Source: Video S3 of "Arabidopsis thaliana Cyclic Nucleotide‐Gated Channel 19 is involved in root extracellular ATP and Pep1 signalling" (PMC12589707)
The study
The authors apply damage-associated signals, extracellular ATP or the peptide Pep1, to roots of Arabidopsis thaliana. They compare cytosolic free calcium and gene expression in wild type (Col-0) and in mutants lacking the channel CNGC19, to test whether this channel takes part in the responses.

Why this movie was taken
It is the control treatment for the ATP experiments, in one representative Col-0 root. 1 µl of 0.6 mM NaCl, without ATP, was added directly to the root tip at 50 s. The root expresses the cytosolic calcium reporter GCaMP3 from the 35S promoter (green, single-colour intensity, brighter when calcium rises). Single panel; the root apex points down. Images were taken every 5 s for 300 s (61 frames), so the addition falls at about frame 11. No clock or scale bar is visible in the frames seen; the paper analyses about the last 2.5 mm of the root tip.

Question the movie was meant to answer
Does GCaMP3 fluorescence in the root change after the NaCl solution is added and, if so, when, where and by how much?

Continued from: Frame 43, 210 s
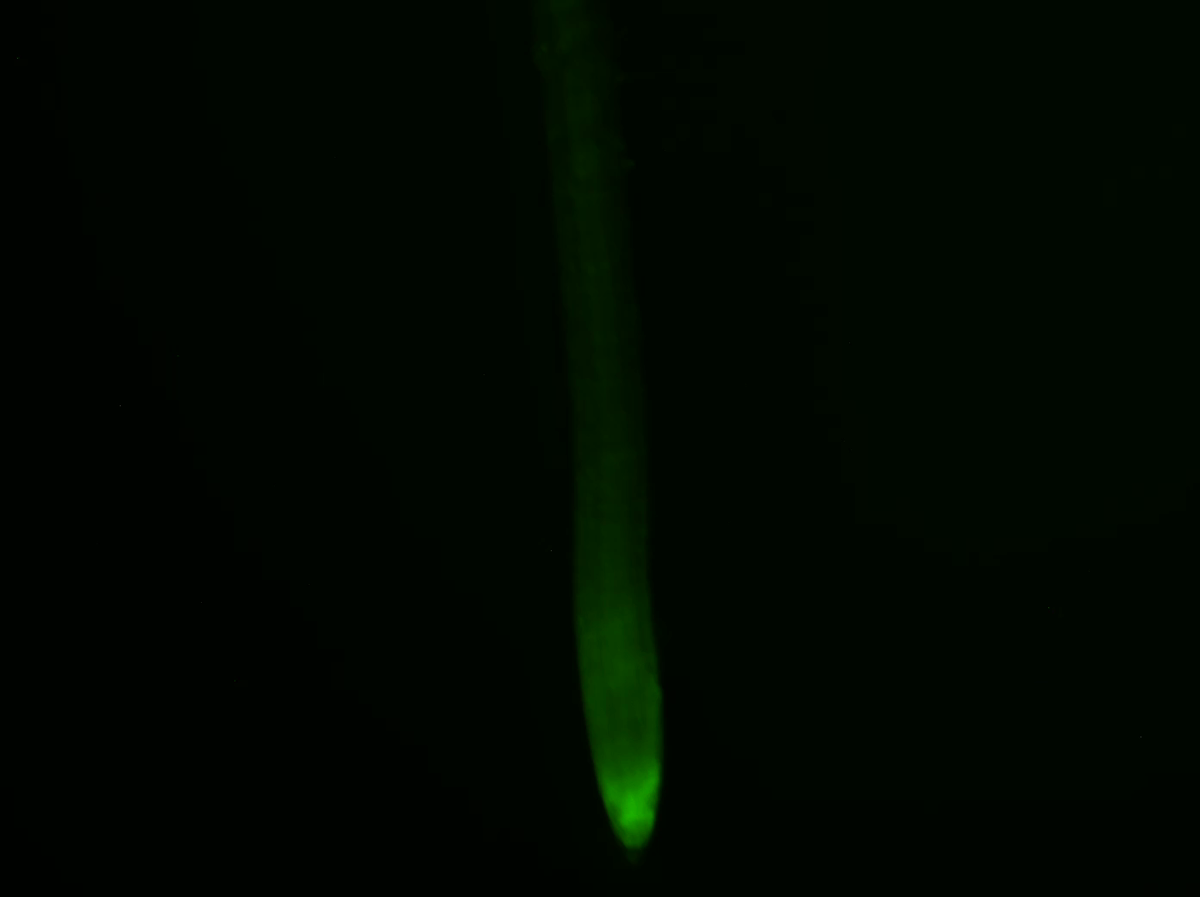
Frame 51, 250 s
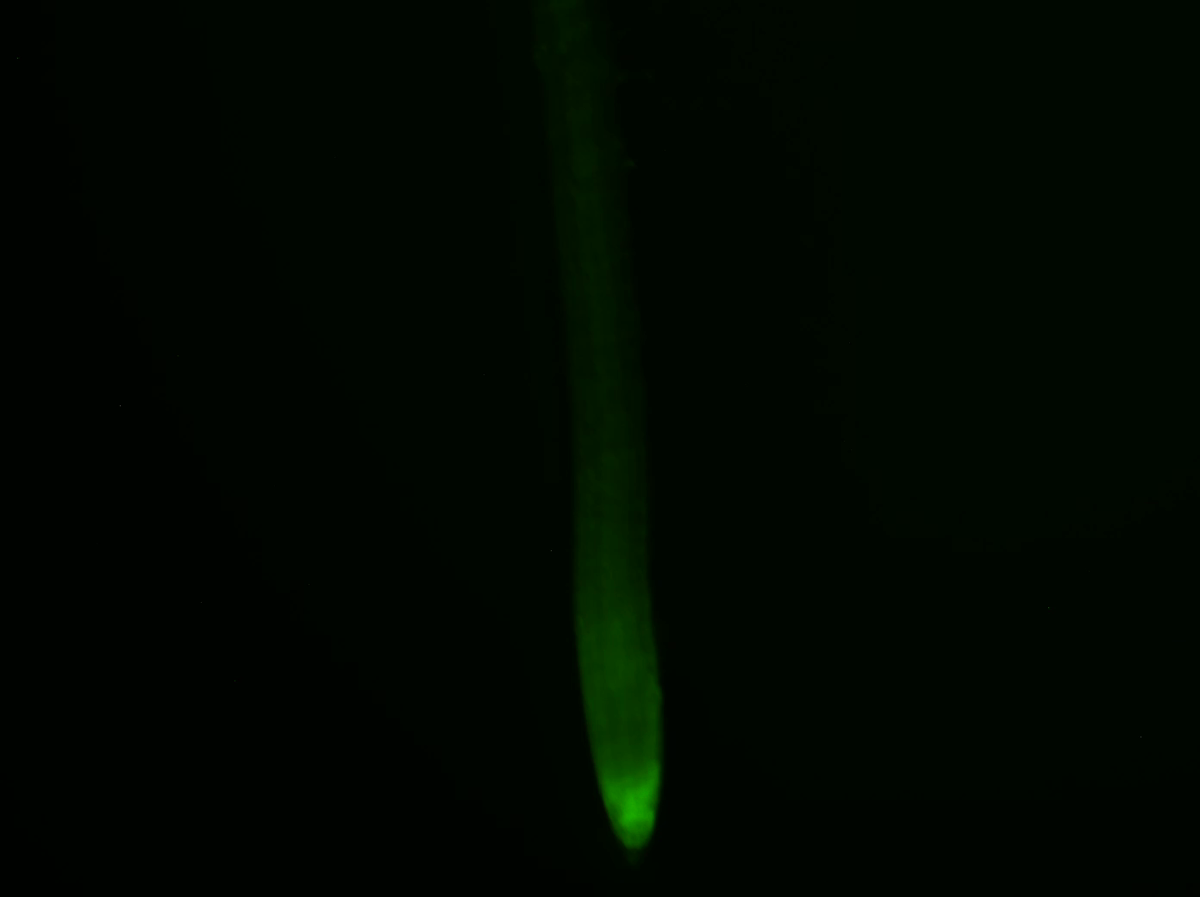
The root has settled into a near-steady calcium state, with entry and removal again roughly balanced along its length. Over these 40 s, GCaMP3 loses a few percent more in most of the meristem and the cap, and rather more in the meristem core and oldest tissue, and no front, local flash or new rise appears. This supports the slowing decline seen by 210 s: most of the excess calcium had already been cleared. The remaining loss is probably final clearance in these last cells to respond, perhaps with mild bleaching. A slightly brighter meristem near the lateral root cap shoulder persists without moving, so it is probably standing reporter signal or dense cytoplasm rather than unfinished recovery.

The added solution presumably still surrounds the root, yet calcium stays low. The earlier rises therefore fit a response to the act of addition, such as touch, wetting or a sudden osmotic or ionic change, better than one sustained by dilute NaCl. Desensitisation to a continuing stimulus remains possible.

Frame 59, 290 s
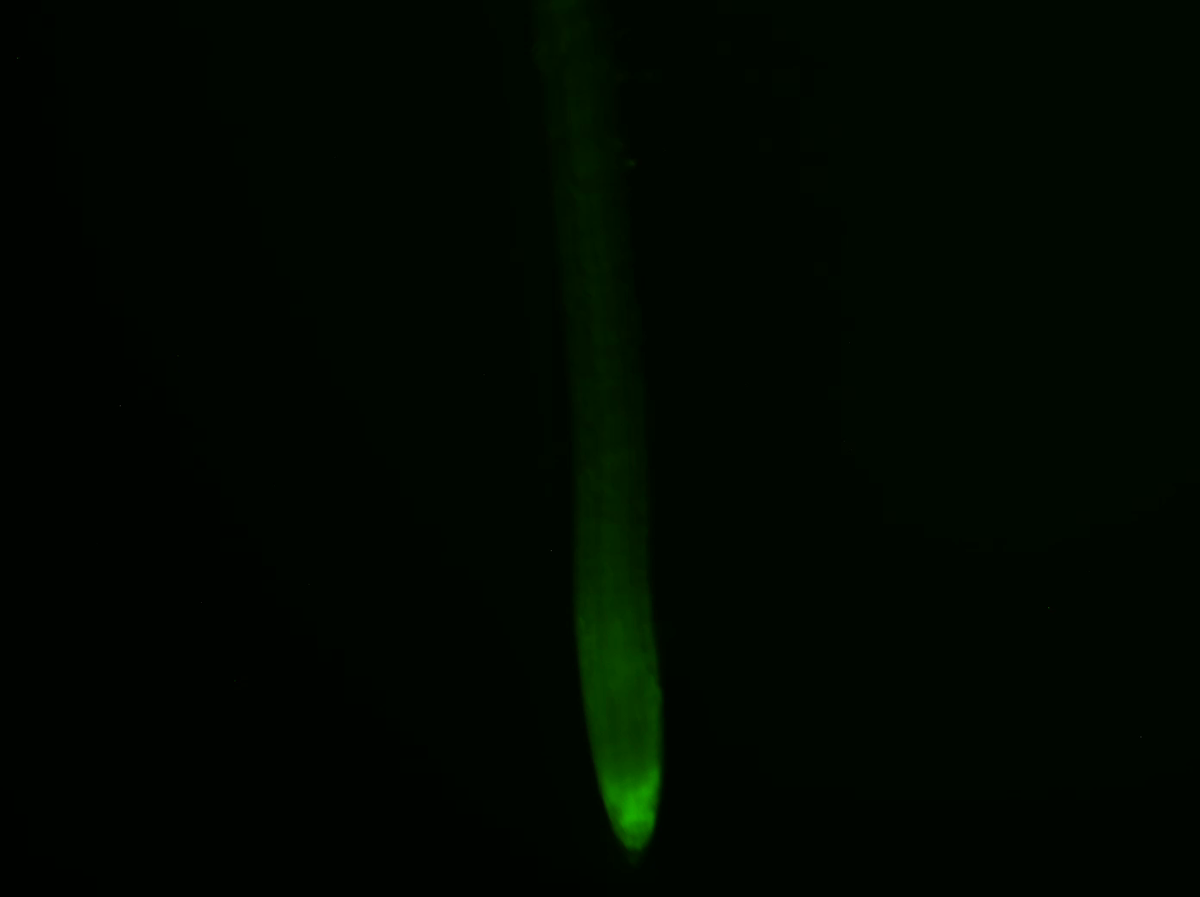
The root holds its resting calcium balance through 290 s, four minutes after the drop. GCaMP3 stays almost unchanged from cap to older root, and no front or local flash appears. The slightly brighter meristem near the lateral root cap shoulder keeps its place and level. This strengthens the view that it is standing reporter signal, and it makes continued clearance an unlikely explanation.

The control is therefore not silent. The older root rose nearly all at once within about 10-15 s of addition. A band then moved tipward into the meristem, peaking there at 145-150 s, while the older root rose again, more weakly, at about 95-140 s; both had largely cleared by 210 s. The cap gained perhaps 10% at most.

Other work also saw solvent drops raise root GCaMP3, and suggested touch or a hypo-osmotic response [PMC7503278]. In this study's movies a cngc19-1 root given NaCl repeats the order seen here, whereas a Col-0 root given half-strength growth medium shows no comparable band, so dilution may matter more than touch. With one root of each, that is a guess. An ATP-specific response must exceed this background in size, timing or site, especially in the tip.

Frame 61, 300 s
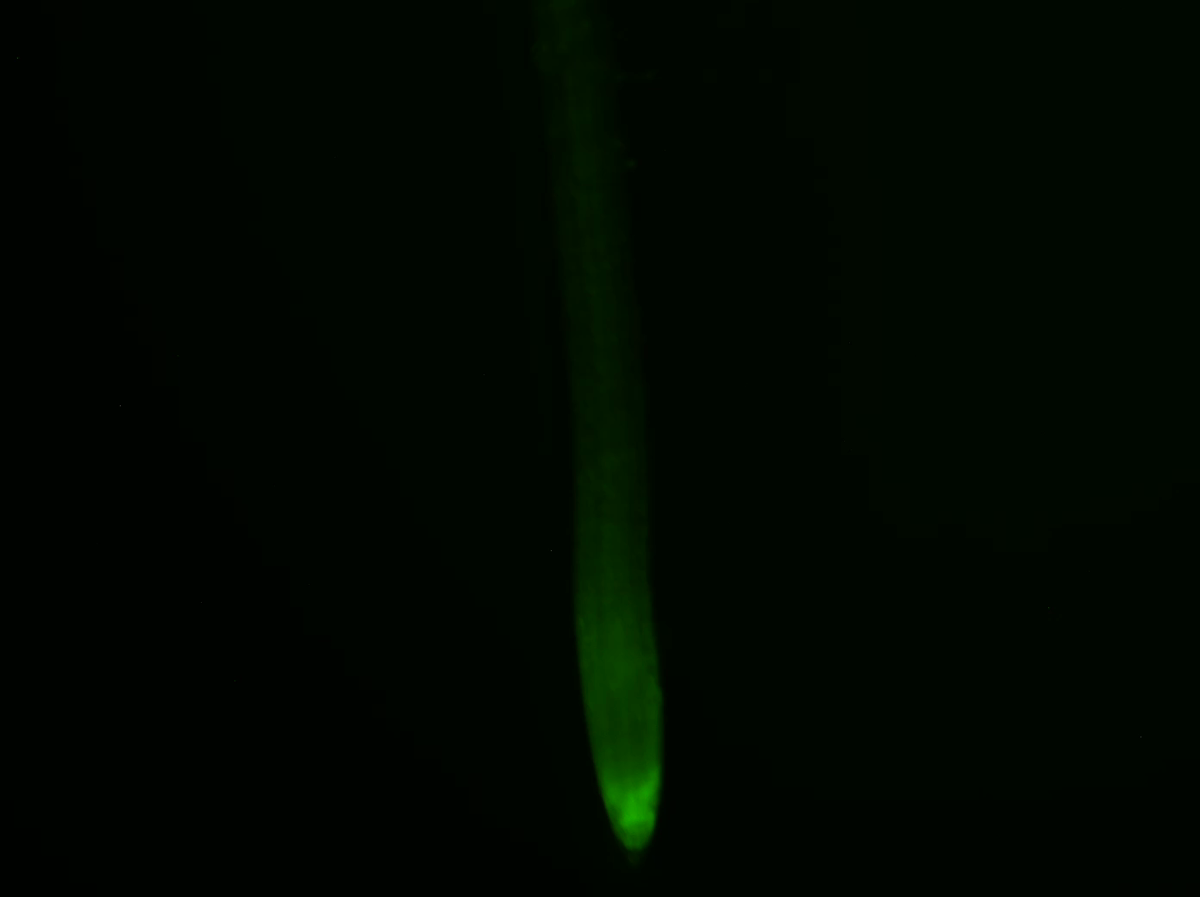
The root ends the recording at the same calcium balance, with no visible change in GCaMP3 from cap to older root over these last 10 s. The faint softening in the oldest tissue is no larger than frame-to-frame variation, so it is not evidence of calcium movement.

The steady end state shows that, at the tissue level, the cells cleared both the travelling rise and the older root's second rise, and started nothing further in the last minute and a half. If the diluted salt were itself a continuing stimulus, the root would have to have adapted to it. A brief trigger, such as touch, wetting or sudden dilution, remains the simpler explanation, though still a guess. Judged against each zone's own pre-drop level, displayed GCaMP3 peaked at about 3-4 times in the older root, 2.5-3 times in the elongation zone and 1.5-2 times in the meristem. These values mix calcium with the optical change at the drop: several zones end 10-20% below their starting level. More roots would show whether this pattern is typical of the control.

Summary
Root cells keep cytosolic calcium low with pumps and exchangers. Opening channels lets calcium in, and GCaMP3 brightens until removal restores the balance. This root was steady until the drop at 50 s. At 55 s the cap and meristem dimmed abruptly, probably because liquid altered the light path. By 60 s GCaMP3 had risen along the whole visible older root nearly at once, led by one flank, and it peaked at about 65 s. As older cells recovered, a band moved tipward through the probable elongation zone at a fairly steady three-quarters of a root diameter per 10 s. It slowed only in the meristem, where the signal near the lateral root cap shoulder peaked at 145-150 s. Meanwhile the older root, not fully recovered, rose a second time from about 95 s; this weaker rise crested at about 110 s near the elongation zone and 140 s in the oldest tissue. Clearance then prevailed, and the root was nearly steady from about 210-250 s. The cap gained perhaps 10% around 115-165 s, which may be partly scattered light. Touch, wetting or a sudden osmotic or ionic change probably triggered the response.

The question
Yes: GCaMP3 changes after the NaCl addition, so this control root is not silent. Frames at 0-50 s show the stable baseline; 60-65 s the older-root rise, 70-120 s its tipward passage, 105-140 s the older root's second rise, 145-150 s the meristem peak, and 165-250 s recovery. Against each zone's pre-drop level, displayed signal peaks at about 3-4 times in older root, 2.5-3 times in the elongation zone and 1.5-2 times in the meristem. These ratios are uncalibrated and affected by the optical change at the drop. One root cannot identify the trigger. A cngc19-1 root given the same NaCl repeats the order, so CNGC19 is not obviously needed for it.

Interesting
1. The response starts in older root, although the tip was treated, and starts almost simultaneously there. Liquid running along the root could dilute or stretch all these cells together. Other work suggested touch or a hypo-osmotic response to solvent drops [PMC7503278], and the study's Col-0 root given half-strength medium shows no comparable band, so dilution is a good candidate. The order is fairly certain, the cause is not. Compare drops matched in osmolarity with dilute ones, dry touch and gentle flow, with a dye tracking the liquid.

2. The older root responds twice, the second crest shifting shootward while the first response travels tipward. The cngc19-1 NaCl root shows the same second rise, so it is probably not an accident of focus. Slower kinetics in older cells or a signal relayed shootward could explain it. Test with kymographs from several roots, calcium-channel blockers and cuts between zones.

3. A central strip recovers after the flanks, at about 105-150 s. Inner tissue may receive calcium later or clear it more slowly, but out-of-focus light or a slow surface file could look the same. I am sure of the lag, unsure of the tissue. Light-sheet imaging with a ratiometric reporter in specific cell layers would tell.

